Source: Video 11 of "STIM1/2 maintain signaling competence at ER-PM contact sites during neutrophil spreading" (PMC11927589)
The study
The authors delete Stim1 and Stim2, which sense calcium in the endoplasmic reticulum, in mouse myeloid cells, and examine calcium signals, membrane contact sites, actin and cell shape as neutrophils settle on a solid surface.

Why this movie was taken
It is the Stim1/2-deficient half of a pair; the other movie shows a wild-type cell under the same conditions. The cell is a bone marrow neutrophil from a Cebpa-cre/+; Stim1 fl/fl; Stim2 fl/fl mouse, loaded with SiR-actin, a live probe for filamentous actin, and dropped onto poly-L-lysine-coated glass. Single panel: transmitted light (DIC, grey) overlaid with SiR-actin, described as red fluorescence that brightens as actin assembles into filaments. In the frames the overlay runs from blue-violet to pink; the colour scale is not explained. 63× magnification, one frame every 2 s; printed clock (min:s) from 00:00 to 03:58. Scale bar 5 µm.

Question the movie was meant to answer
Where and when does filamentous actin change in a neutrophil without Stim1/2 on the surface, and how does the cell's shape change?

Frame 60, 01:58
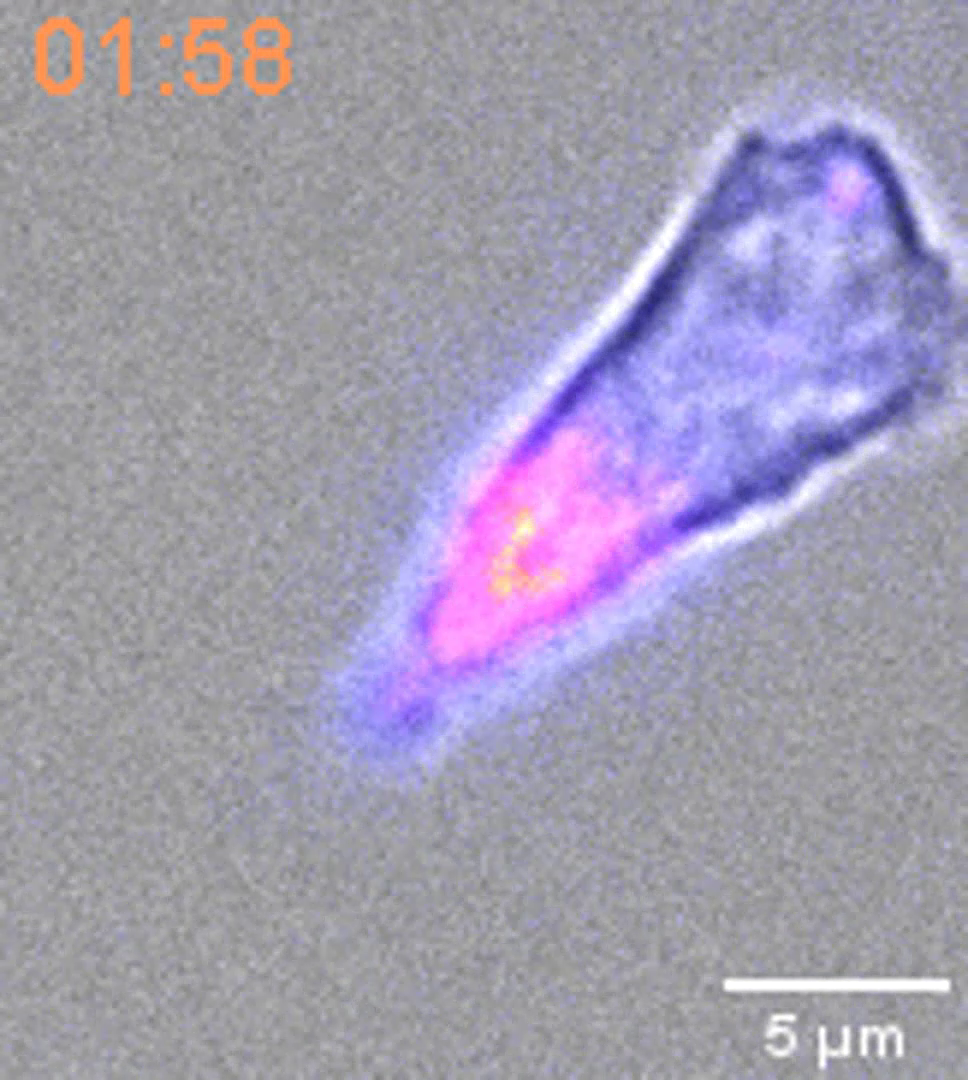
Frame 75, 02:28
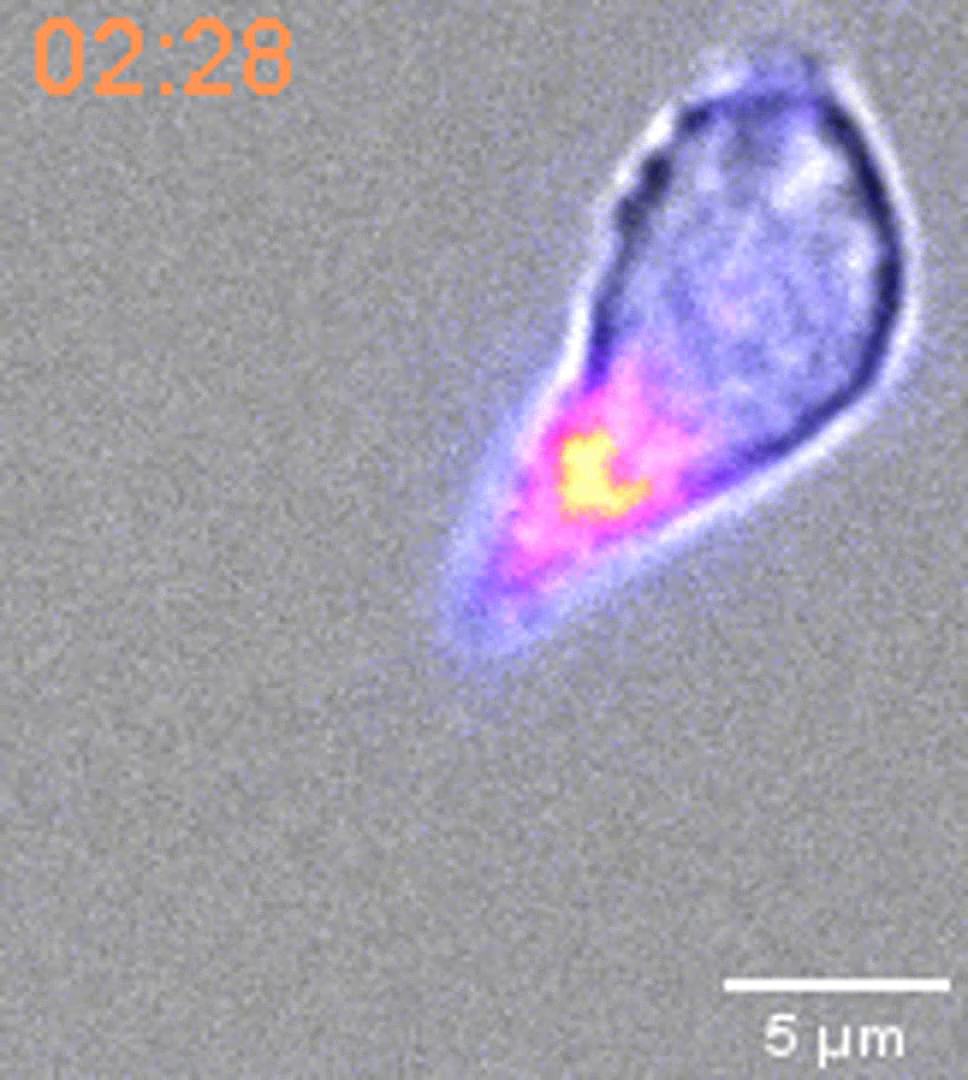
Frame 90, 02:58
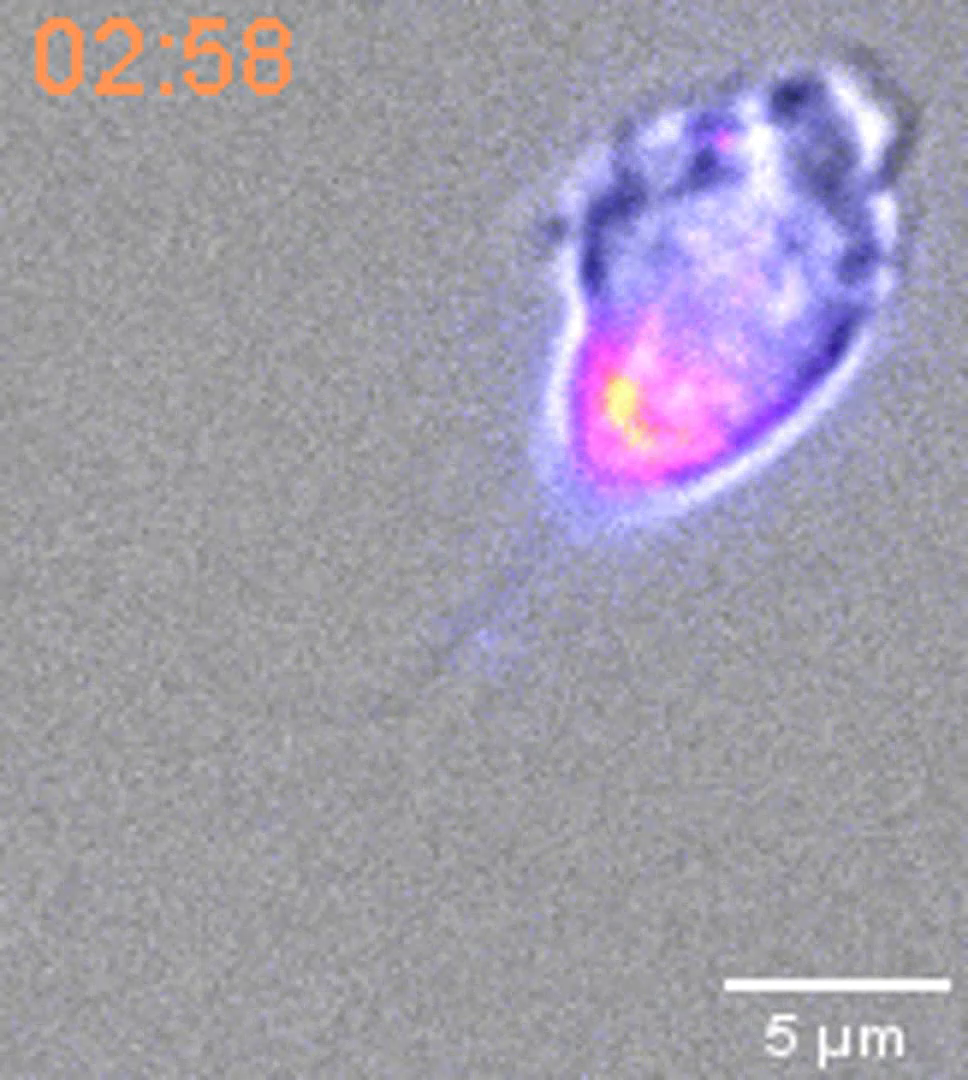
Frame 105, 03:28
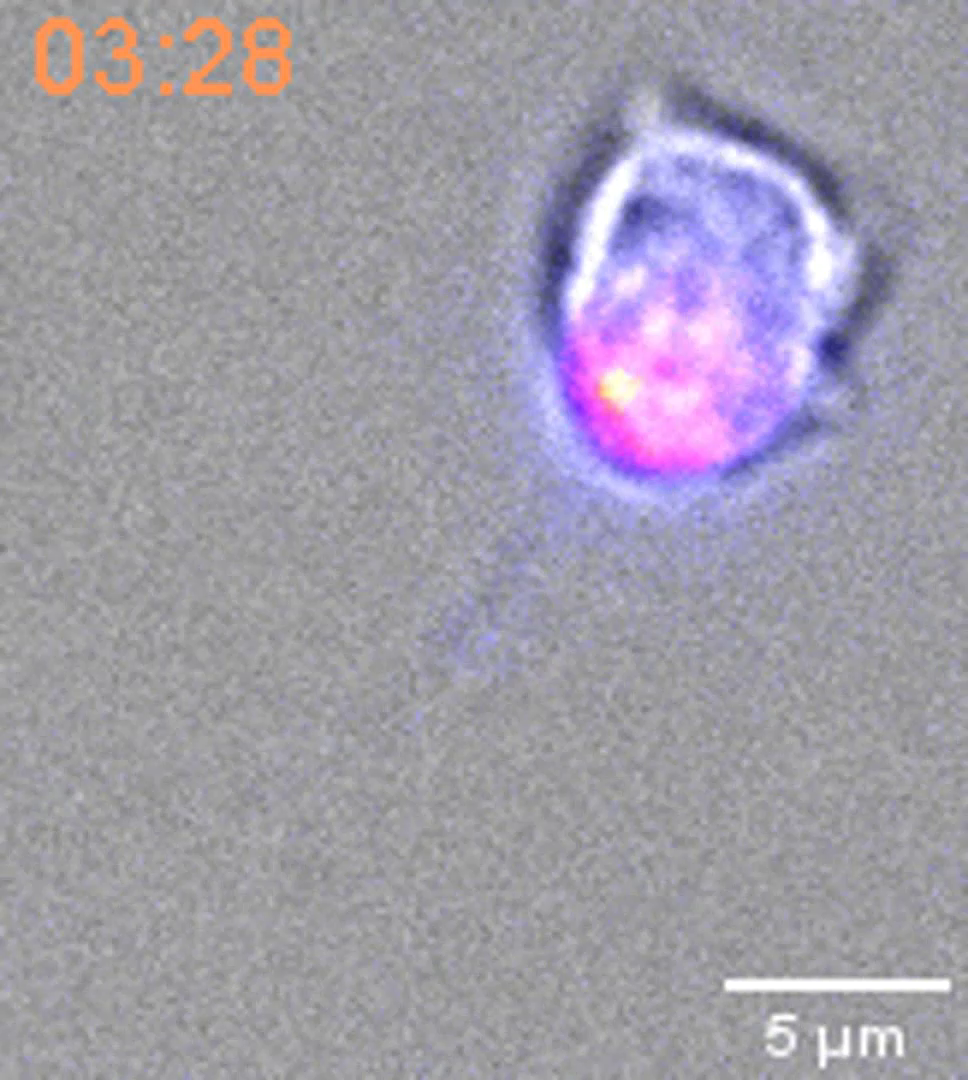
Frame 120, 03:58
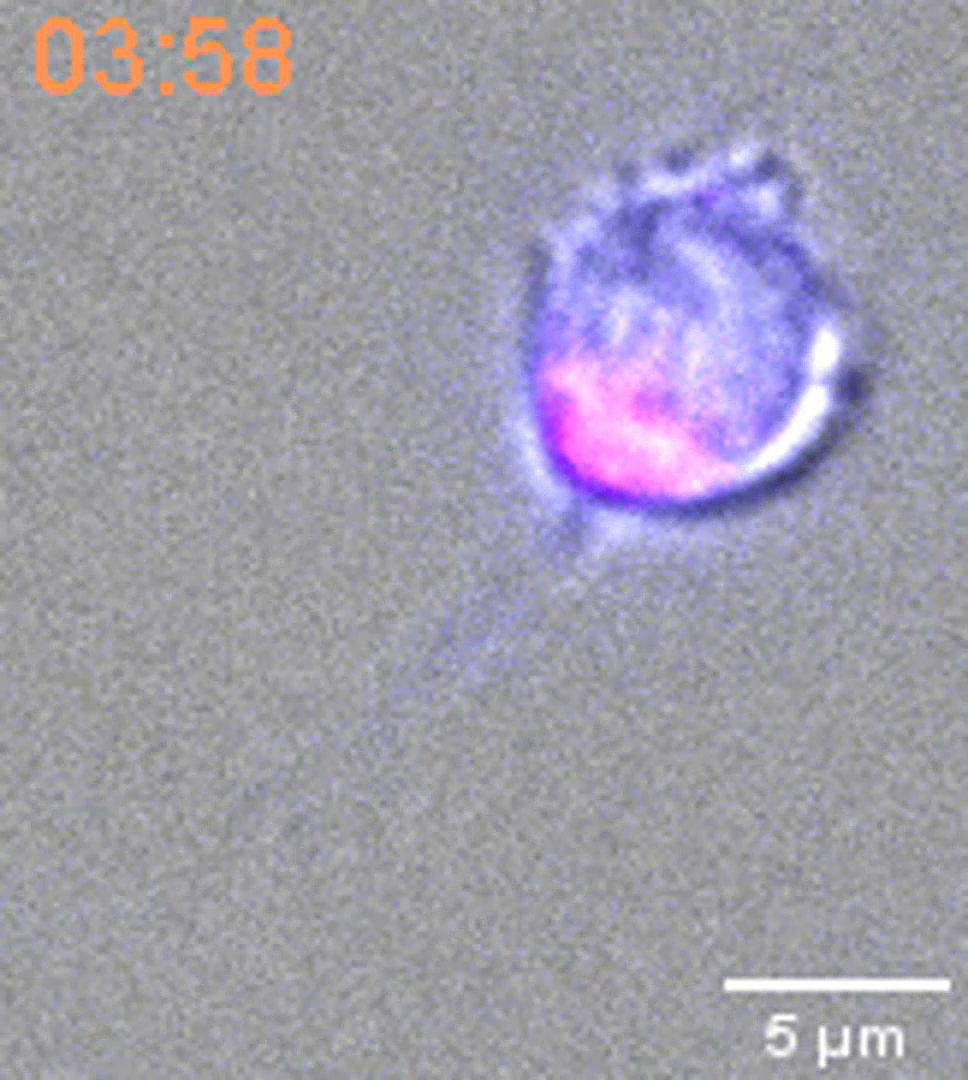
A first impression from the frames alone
The rear actin cap outlasts front collapse and rounding, and new ruffles open opposite it. Frames: the front loses its ruffles and the body rounds to about 9 µm, but SiR-actin stays biased to the old rear, gathers into a sharply bounded cap by 03:44, and the next knobbly crown forms on the opposite side at 03:52-03:58. Established: in HL60 neutrophil-like cells RhoA-ROCK-myosin II makes the rear resist new fronts. Inference: the rear may store the polarity axis while the front is switched off, and this would not need STIM. There is only one collapse and reopening, so the match in direction could be chance or tether-imposed.

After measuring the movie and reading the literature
Rear actin patch outlasts rounding; new ruffles vary
In one white blood cell lacking Stim1/2 and in one normal cell, the actin patch at the rear lasted while the body rounded up beside a tail stuck to the glass, but only the first of these reopened its ruffles roughly opposite the patch; in the normal cell they opened mostly to the sides.

The tests that would decide this finding cannot be run here: many reopening events, cells without a stuck tail, and a block of rear contraction. The one comparison possible, against the wild-type partner, went against half of it.

Neutrophils settling on glass polarise, with ruffles at one end and actin-rich contractile cortex at the other. The first reader proposed that in a Stim1/2-deficient cell the rear cap outlives the front and points the next ruffles to the opposite side.

The first half stands in 2 of 2 cells, one per genotype. In the knockout the body shrinks from 79 to about 56 um2 while the SiR-actin direction moves by no more than about 17 degrees. The wild-type cell keeps a brighter plug as it rounds. This is therefore not peculiar to the knockout.

The second half holds in 1 of 2. The knockout crown opens at frames 117-120 roughly opposite the cap, about 20-30 degrees off and about 100 degrees wide. In wild type, five measurable frames put ruffles 68-91 degrees away from opposite, switching sides; the clock hides part of that view.

Other details also fail. The knockout cap does not gather: its signal and bright area fall by a third to a half and its edge does not sharpen. Its front is not fully off, since knobs remain until about frame 115. The rim's return to the look of the unspread cell shows part of the change is drawing in or lifting. Nor is the order settled: wild-type SiR is nearly even when the first ruffle appears, but the knockout already has a weak rear bias.

A tail remnant stays fixed to the glass on the cap's axis. The simplest reading, inferred rather than seen, is that a held, contracted rear leaves the front and flanks free to ruffle. That suits the wild-type flank ruffles too. It does not exclude an inhibitory rear, because no myosin, RhoA or adhesion signal was imaged, and the jasplakinolide-type probe might favour stable actin.

The paper shows both cells in Fig. 7B to 120 s, with traces to 180 s, and discusses signal strength and duration; Figs 4, S3, S5 and S6 do not measure reopening. A resistant rear is known from HL60 cells (PMC8595366), which also cites earlier work on directional memory.

What is left is one ordinary example without Stim1/2 of rear actin outlasting rounding. The claim that it stores direction is untested.

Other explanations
1. Rear stores the axis by active inhibition (RhoA/ROCK/myosin or moesin), about 10% as the main cause here. For: rears of strongly polarised HL60 cells are refractory (PMC8595366). Against: 1 of 2 cells reopens near opposite, with an offset of 20-30 deg or more; no perturbation. 
2. Chance or incomplete collapse, about 15%: the crown is regrowth of a front that never fully stopped. For: knobs through f115, only about 4 s nearly smooth. 
3. Probe effect, may add to any: SiR-actin is jasplakinolide-based and such probes affect actin dynamics (PMC12684325, abstract); loaded at 1 uM with verapamil. Untested. 
4. Splice or exposure artefact: rejected for the cap; background blue is steady at 2.6-4.1 from f88 on, after a bump at f80-84.

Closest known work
Nearest opened: PMC8595366: in HL60 neutrophils a strong rear is refractory and RhoA/ROCK/myosin II limits reorientation. Same: the rear outlasts changes at the front. Differs: optogenetic input in channels; no tethered rounding, no STIM loss. It cites Prentice-Mott 2016 PNAS, 'Directional memory arises from long-lived cytoskeletal asymmetries in polarized chemotactic cells' (original not opened; a guessed id failed, a check, and another gave an unrelated paper), described there as direction kept after chemoattractant is removed and returned, partly through moesin. PMC4197085 (opened): leukocyte rear F-actin oscillates with a 1.9-3.3 min period in fish. PMC3808352 (abstract): uropod retraction failure with low RhoA. Left as new: one example without Stim1/2 of rear SiR outlasting rounding.

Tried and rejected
First-report claims withdrawn: that wild type repeats the whole pattern, and that in both cells the ruffle precedes the cap. Largest-circle centring failed on late knockout frames and its outline includes halo, so a check is no longer used. Circle fit failed for knockout f117-120 and wild type f80, 92, 96, 100, 116, 120 (radius or centre jumps; f108 has almost no texture), so those are left out. First mask included halo, so its areas are unused. Radial growth was noisy; whole-rim change mixes refocus with ruffling. Signal is a clipped coloured overlay, not linear intensity.

